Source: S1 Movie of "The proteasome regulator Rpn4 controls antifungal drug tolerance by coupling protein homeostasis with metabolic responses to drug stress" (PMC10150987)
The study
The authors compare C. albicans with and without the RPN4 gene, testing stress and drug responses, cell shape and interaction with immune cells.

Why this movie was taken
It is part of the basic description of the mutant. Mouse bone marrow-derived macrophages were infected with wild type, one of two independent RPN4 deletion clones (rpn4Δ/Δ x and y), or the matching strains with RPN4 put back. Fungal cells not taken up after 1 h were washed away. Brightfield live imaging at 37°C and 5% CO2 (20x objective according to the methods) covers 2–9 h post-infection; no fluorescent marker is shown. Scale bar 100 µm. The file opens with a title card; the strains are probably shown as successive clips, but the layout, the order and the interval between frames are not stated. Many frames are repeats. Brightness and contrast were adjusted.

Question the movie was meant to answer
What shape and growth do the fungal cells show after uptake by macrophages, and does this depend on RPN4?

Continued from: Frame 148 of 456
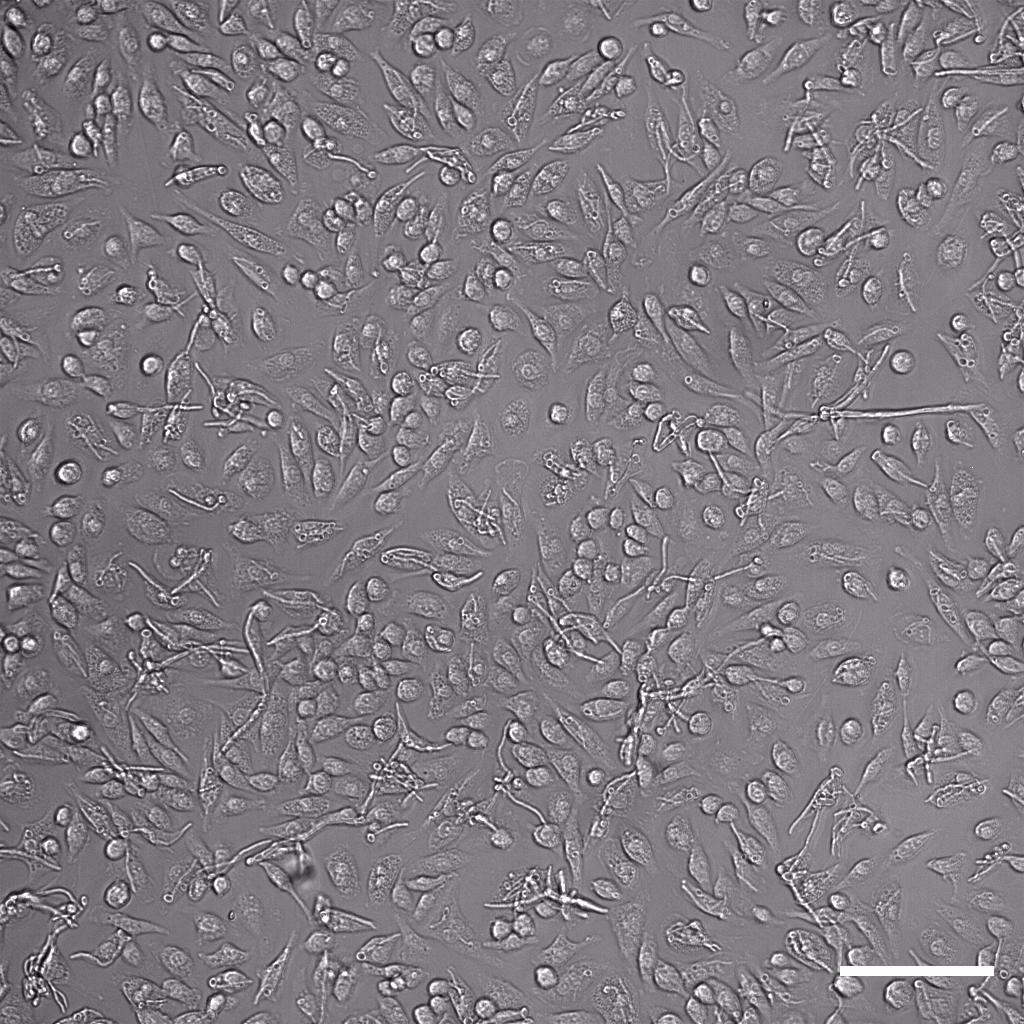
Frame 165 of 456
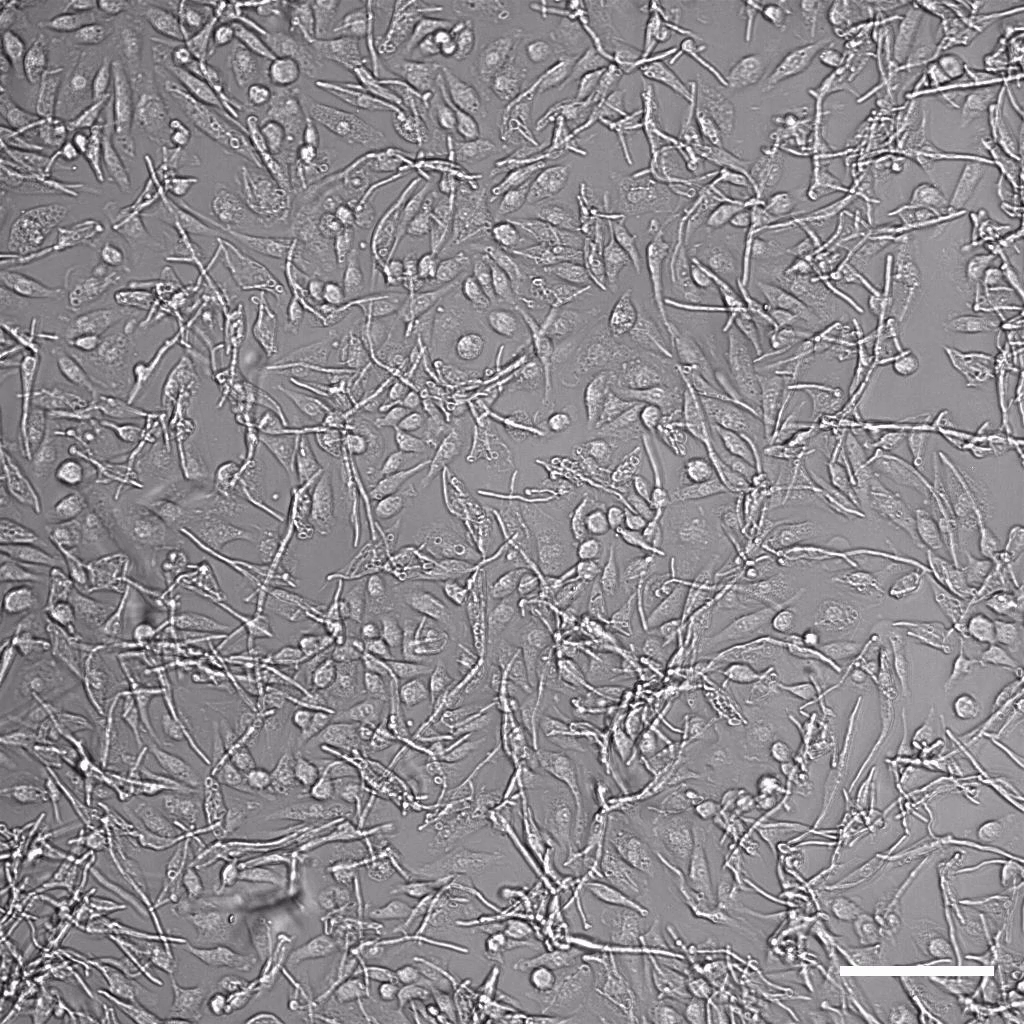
Without RPN4, clone x not only starts hyphae but sustains their growth. Tubes lengthen from the existing clusters into the spaces between macrophages, and many now measure about 50-80 µm, with some tracks near 100 µm. New short side tubes, probably branches or late-emerging filaments, join neighbouring clusters into an open mesh. The tubes stay narrow and mostly straight, so the hyphal form is maintained at this resolution. Some rise out of focus, so growth is already partly upward. Basal proteasome activity is apparently enough for continued tip growth here.

The host layer thins unevenly: groups of plump, rounded macrophages become sparser, and some cells flatten or are drawn out along filaments. Many granular, spread or plump cells nevertheless persist among the hyphae, more than in the wild type after the same number of distinct images. This may mean slower host loss, but fungal load is not controlled, and death, movement and overgrowth cannot be separated. Clone x shows no gross extension defect, though a modest delay remains possible.

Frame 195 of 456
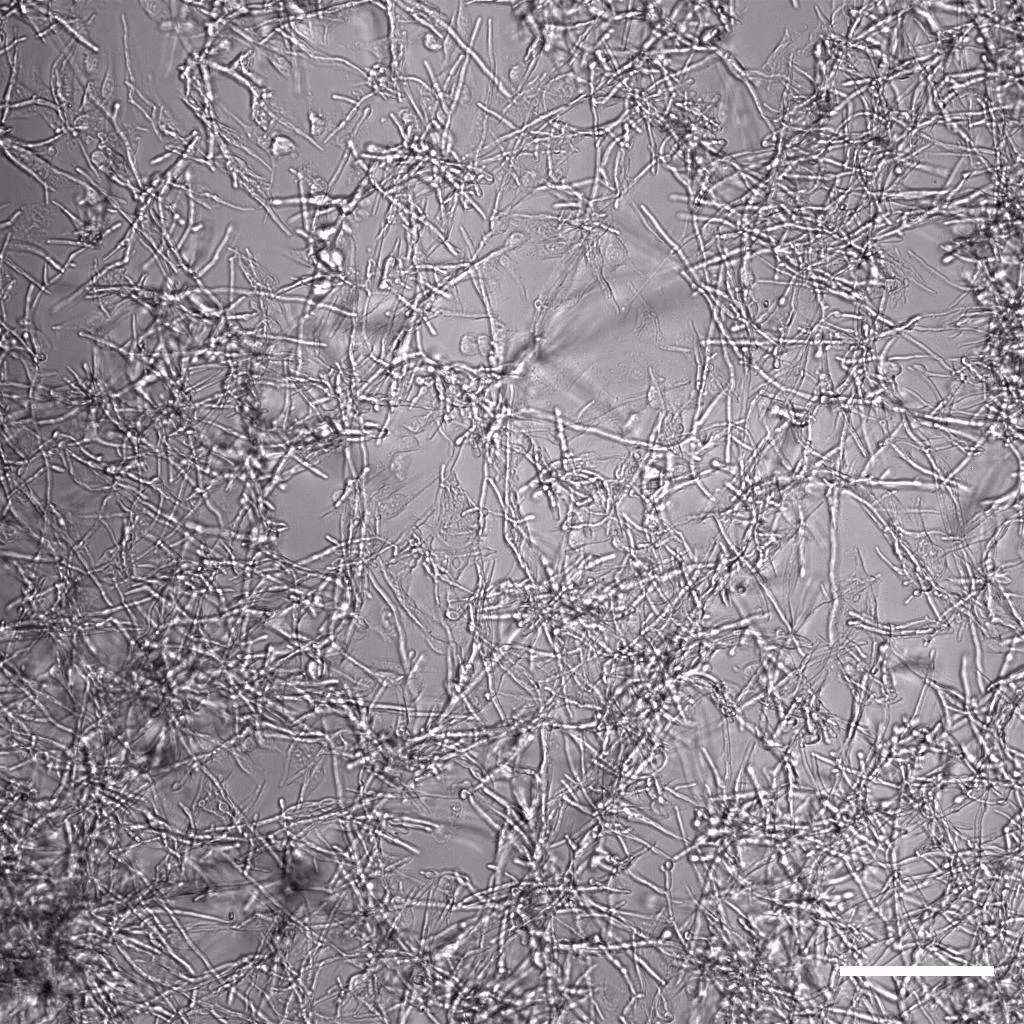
Clone x now overgrows its hosts without RPN4, so its growth continues well past the early hyphal stage. Early in the interval the macrophages seem to vanish at once, but this is mostly a shift of focus: hyphae lose contrast with them, and many of the same cells stay recognisable in place for several further images. Real host loss is slower. Cells become thin and sparse in spaces that hyphae have not yet filled, so overgrowth alone cannot explain it, and by the end mainly faint, flat or granular remnants persist. This weakens my earlier suggestion that host loss might be clearly slower than with wild type, although the focus shift makes the pace hard to judge.

Hyphal mass keeps building as existing filaments and clusters sprout many short tubes that lengthen and cross. Added branch tips probably drive this, and the densest clusters darken as growth piles upward. Basal proteasome activity probably still supports this biosynthesis.

Empty gaps still make up roughly an eighth of the field, against about 4% at the end of the wild-type clip. Both clips contain the same number of distinct images, so grossly unmatched timing is a less likely reason than slightly slower expansion or a lower, patchier starting load.

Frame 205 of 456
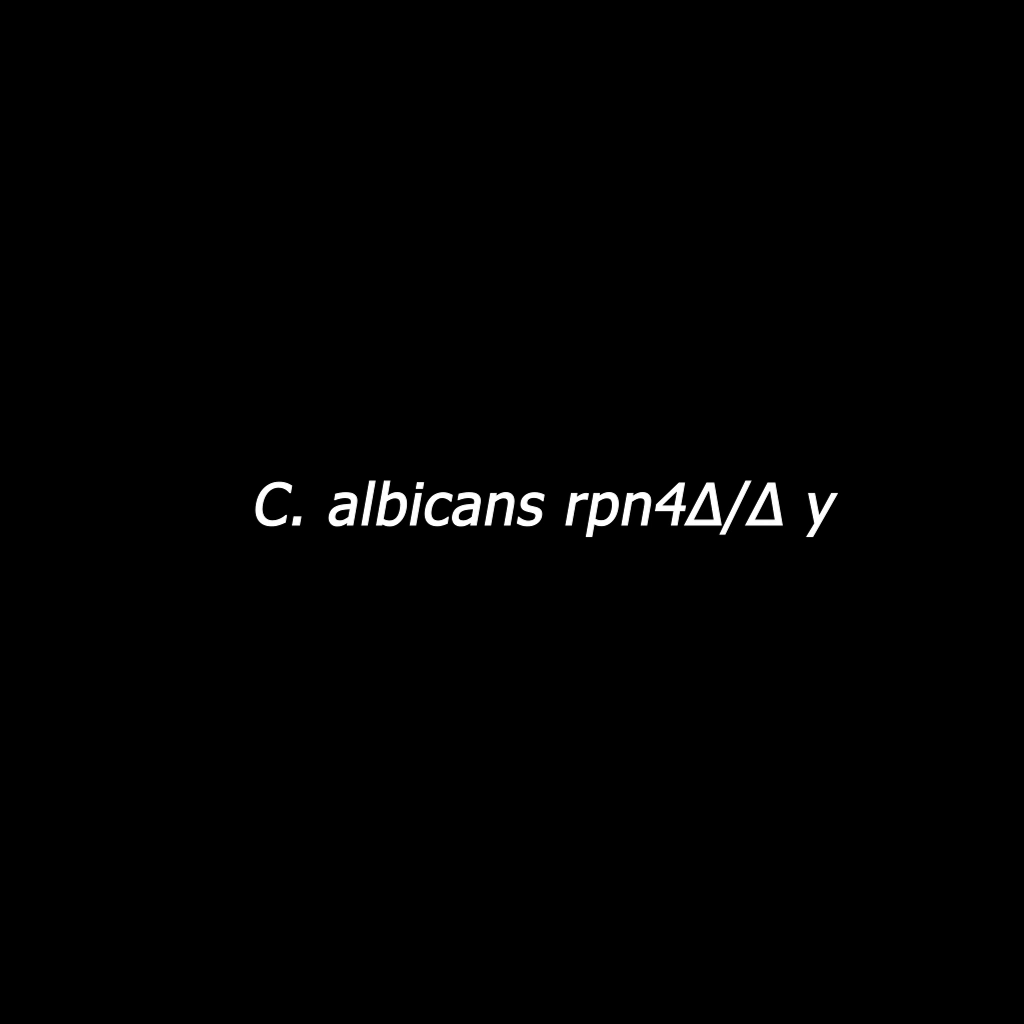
The second RPN4 deletion clone, y, comes next; only its name is shown, so its shape and growth cannot be read yet. Clone x left an extensive but still gapped hyphal network and few recognisable macrophages. In its last view some filaments, especially near the clusters, look slightly beaded, with small round bodies among them. These could be constrictions at septa, lateral yeast cells, or simply short tubes seen end-on, so late growth may be less purely hyphal than I described.

Clone y is an independent test of both points. If it also forms long filaments and overgrows its hosts, Rpn4 is probably dispensable for hyphal growth here. If it shares the gaps or beading, a mild effect of losing RPN4 becomes more plausible, whereas a mismatch would point to clone differences, fungal load or timing. The restored strains must still confirm the cause.

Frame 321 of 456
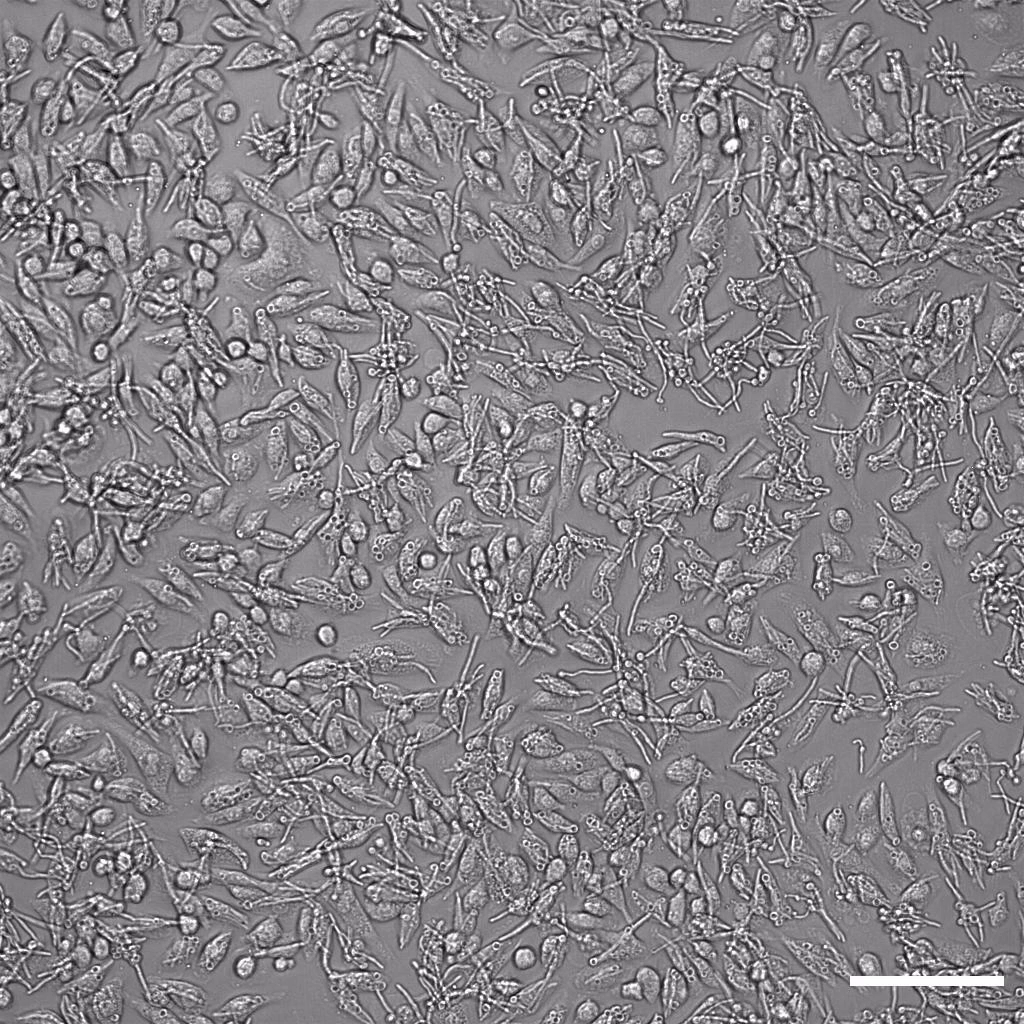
Clone y, the second strain lacking RPN4, forms hyphae and overruns the macrophages, independently repeating clone x. In its first view many round mother cells already carry narrow tubes, commonly about 20-50 µm long, among plump or stretched macrophages, and a few dense clusters have a head start. Tubes lengthen and bridge clusters while many macrophages persist through the first half of the clip. The host layer then thins step by step, without an abrupt drop: cells flatten or shrink to granular remnants while clear spaces remain, so hiding beneath hyphae cannot explain all the loss. Short tubes, probably largely branches, fill those spaces, and the clusters darken as hyphae stack upward.

Clone y ends with only about 5% of its field empty, close to wild type and well below clone x. The large gaps in clone x are therefore not a consistent effect of losing RPN4, and probably reflect fungal load or patchiness. Some late filaments look knobbly, but most stay parallel-sided, so no shared switch to pseudohyphae is evident. Basal proteasome activity probably suffices.

Clone x with RPN4 put back then opens in the same early state, with mother cells bearing tubes of about 20-50 µm, inside stretched macrophages or projecting beyond them. Its fungal load looks heavier than in the earlier clips, which will complicate any test of rescue.

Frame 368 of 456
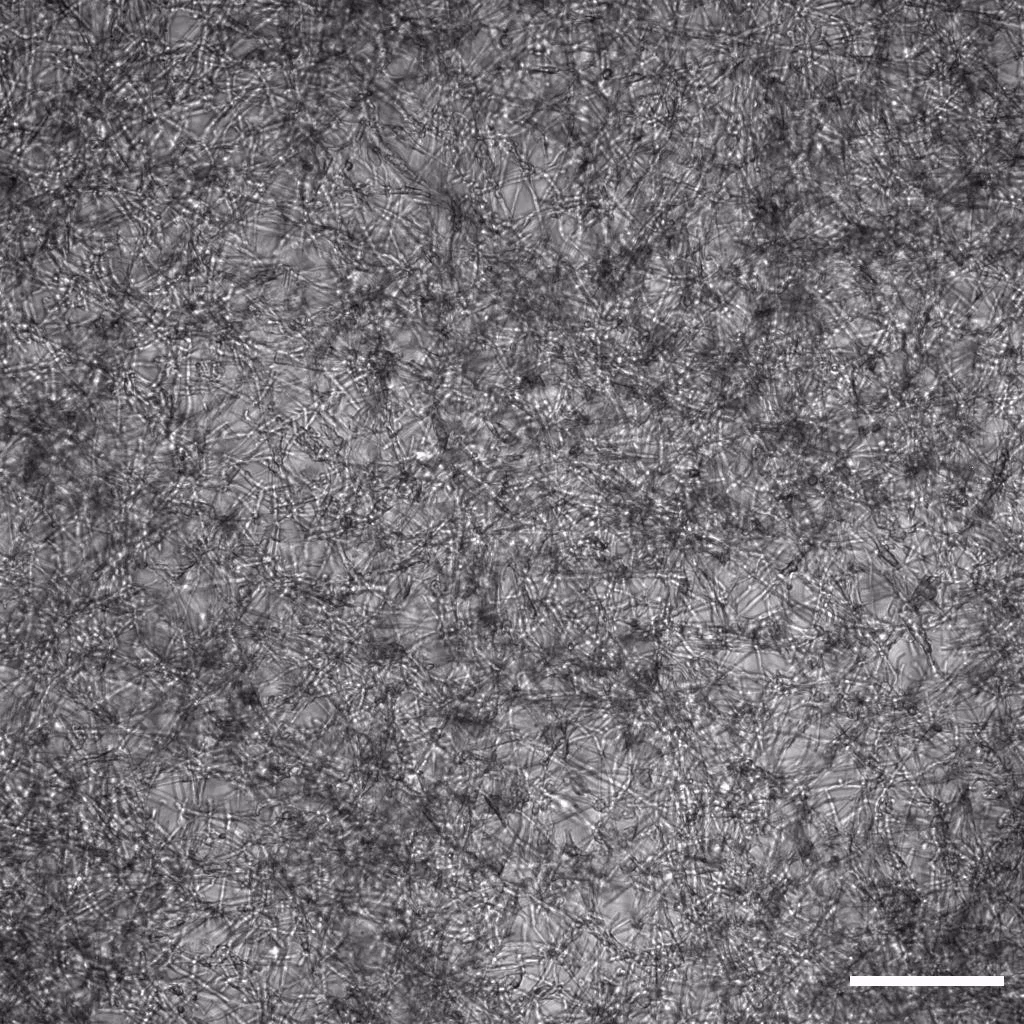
Clone x with RPN4 restored overruns the macrophages and builds a thick hyphal mat, denser than the last views of wild type or of either deletion clone. Hyphae first lengthen and bridge neighbouring clusters while many plump or spread macrophages persist, especially where filaments are sparser. Recognisable macrophages then become scarce before the open spaces have filled, so hiding beneath hyphae cannot explain all of the loss. The change looks abrupt partly because the focus shifts slightly there. Some granular cells remain in place between the filaments afterwards, so loss is staggered; lysis is possible but unproven. Many short tubes then lengthen and cross in the gaps, suggesting that new branch tips multiply growth. Late on, the whole mat darkens and blurs as hyphae probably stack upward.

Closing the gaps could look like rescue of a mild growth defect in clone x. However, this field began much more heavily covered, and clone y nearly closed its gaps without RPN4, so it is weak evidence for one. Beading cannot be judged: the bright spots and segments along filaments could be septa, crossings or tubes seen end-on.

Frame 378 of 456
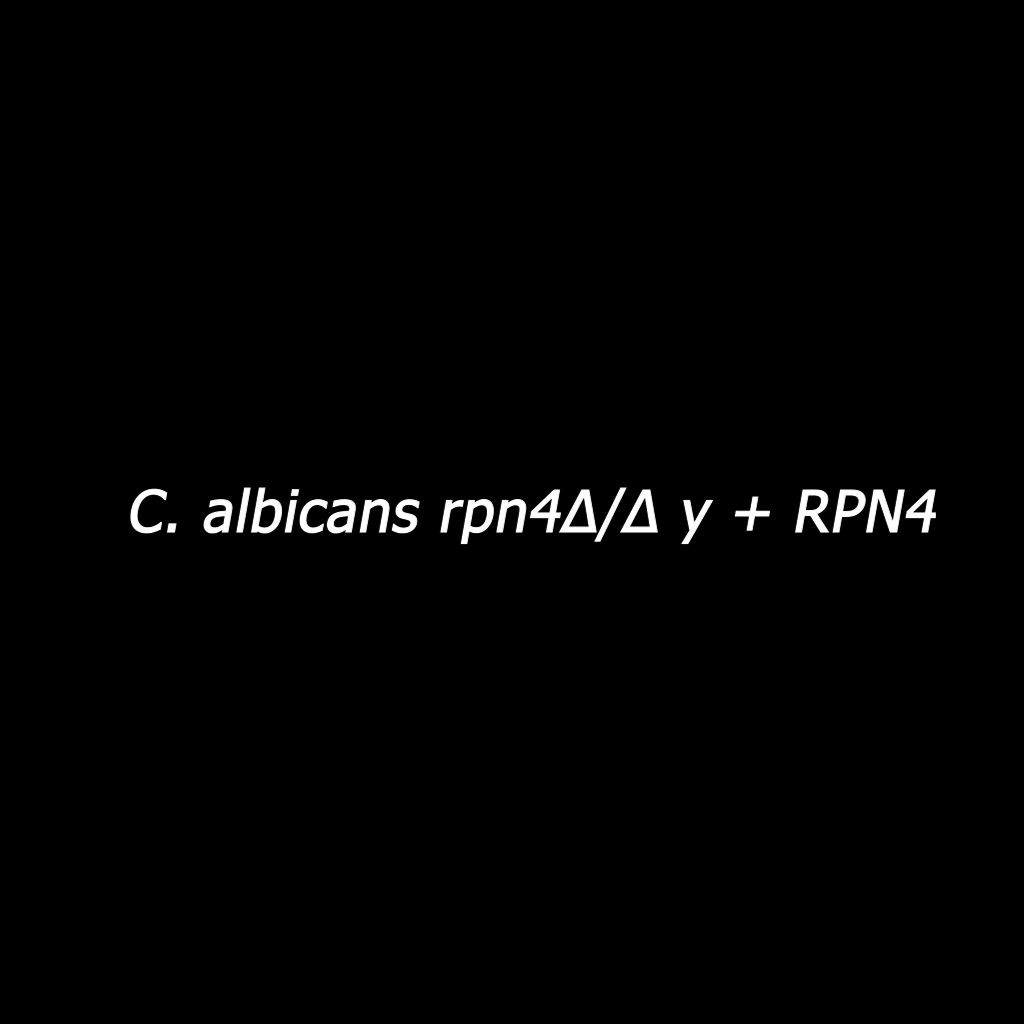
Clone y with RPN4 put back is the last of the five named strains; only its title card is shown, so its shape and growth cannot be read yet. Clone x with the gene restored ended as a deep mat with only small gaps and no recognisable macrophage layer. Many of its hyphae carry bright spots and short segments along their length, probably septa, vacuole-rich compartments or crossings. A similar look in a strain that has RPN4 weakens the idea that the beading in clone x came from losing the gene.

Restored y is a second, independent restored strain. Add-back strains often carry a single gene copy, so Rpn4 levels may be below wild type. If it also filaments early and overgrows its hosts, that shows restoration is compatible with normal hyphal growth. It cannot demonstrate rescue, because clone y already formed hyphae and overran its hosts without RPN4, leaving no obvious filamentation defect to repair.

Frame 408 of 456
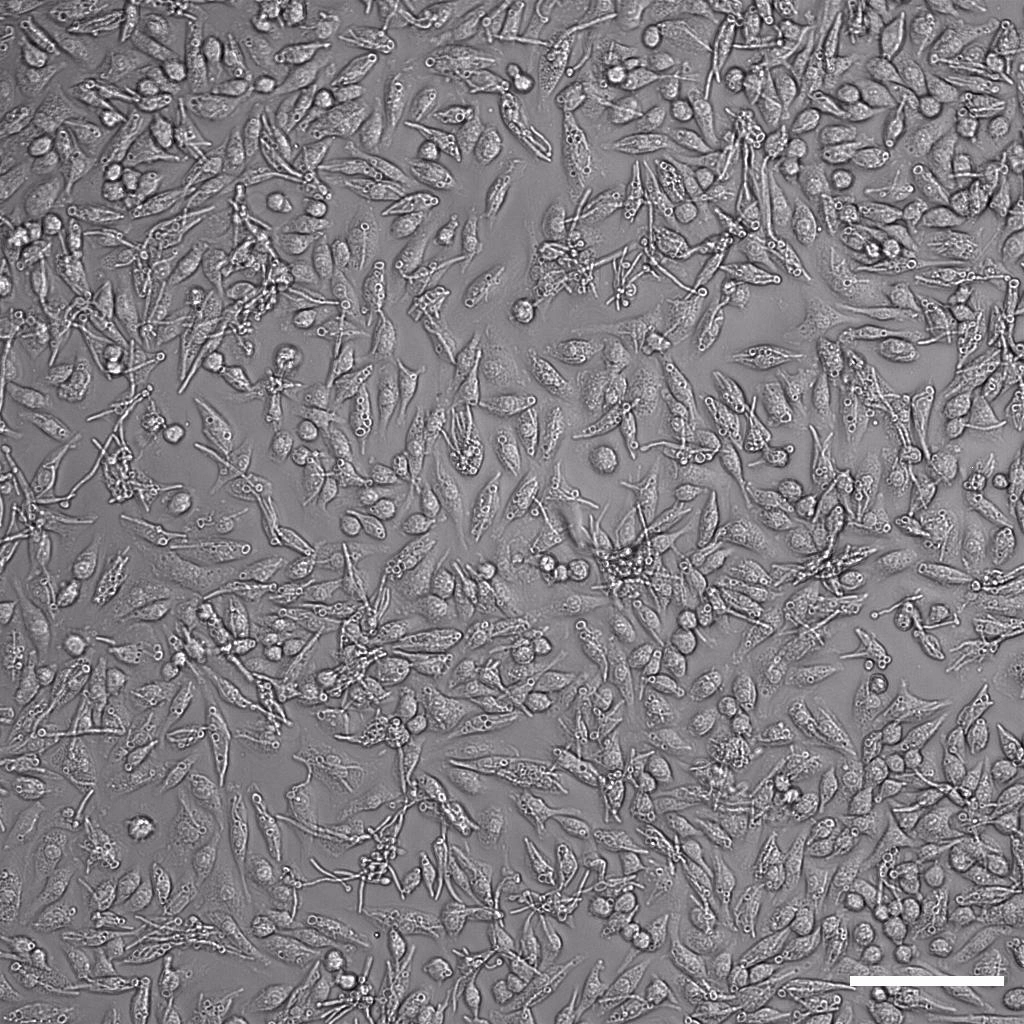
Clone y with RPN4 put back has also switched to hyphal growth. Many small round mother cells carry narrow tubes, mostly about 20–40 µm long, within the range of the other strains' first views. Filamentation therefore looks similar at this stage across all five strains, two of them lacking RPN4, as expected if Rpn4 is dispensable for starting hyphae.

The host's shape gives good evidence that many of these fungi are inside. Several spindle-shaped macrophages hold a round mother cell at one pole with its tube apparently running along the long axis, and one packs many mother cells at one end with a bundle of tubes toward the other. The growing tubes probably push against the host's membrane and cytoskeleton, forcing it to elongate, although macrophages can also become spindle-shaped by themselves. Elsewhere, tubes radiate from crowded clusters into open spaces, so some have escaped or were never enclosed. Most macrophages remain plump or spread, so widespread host loss has not begun.

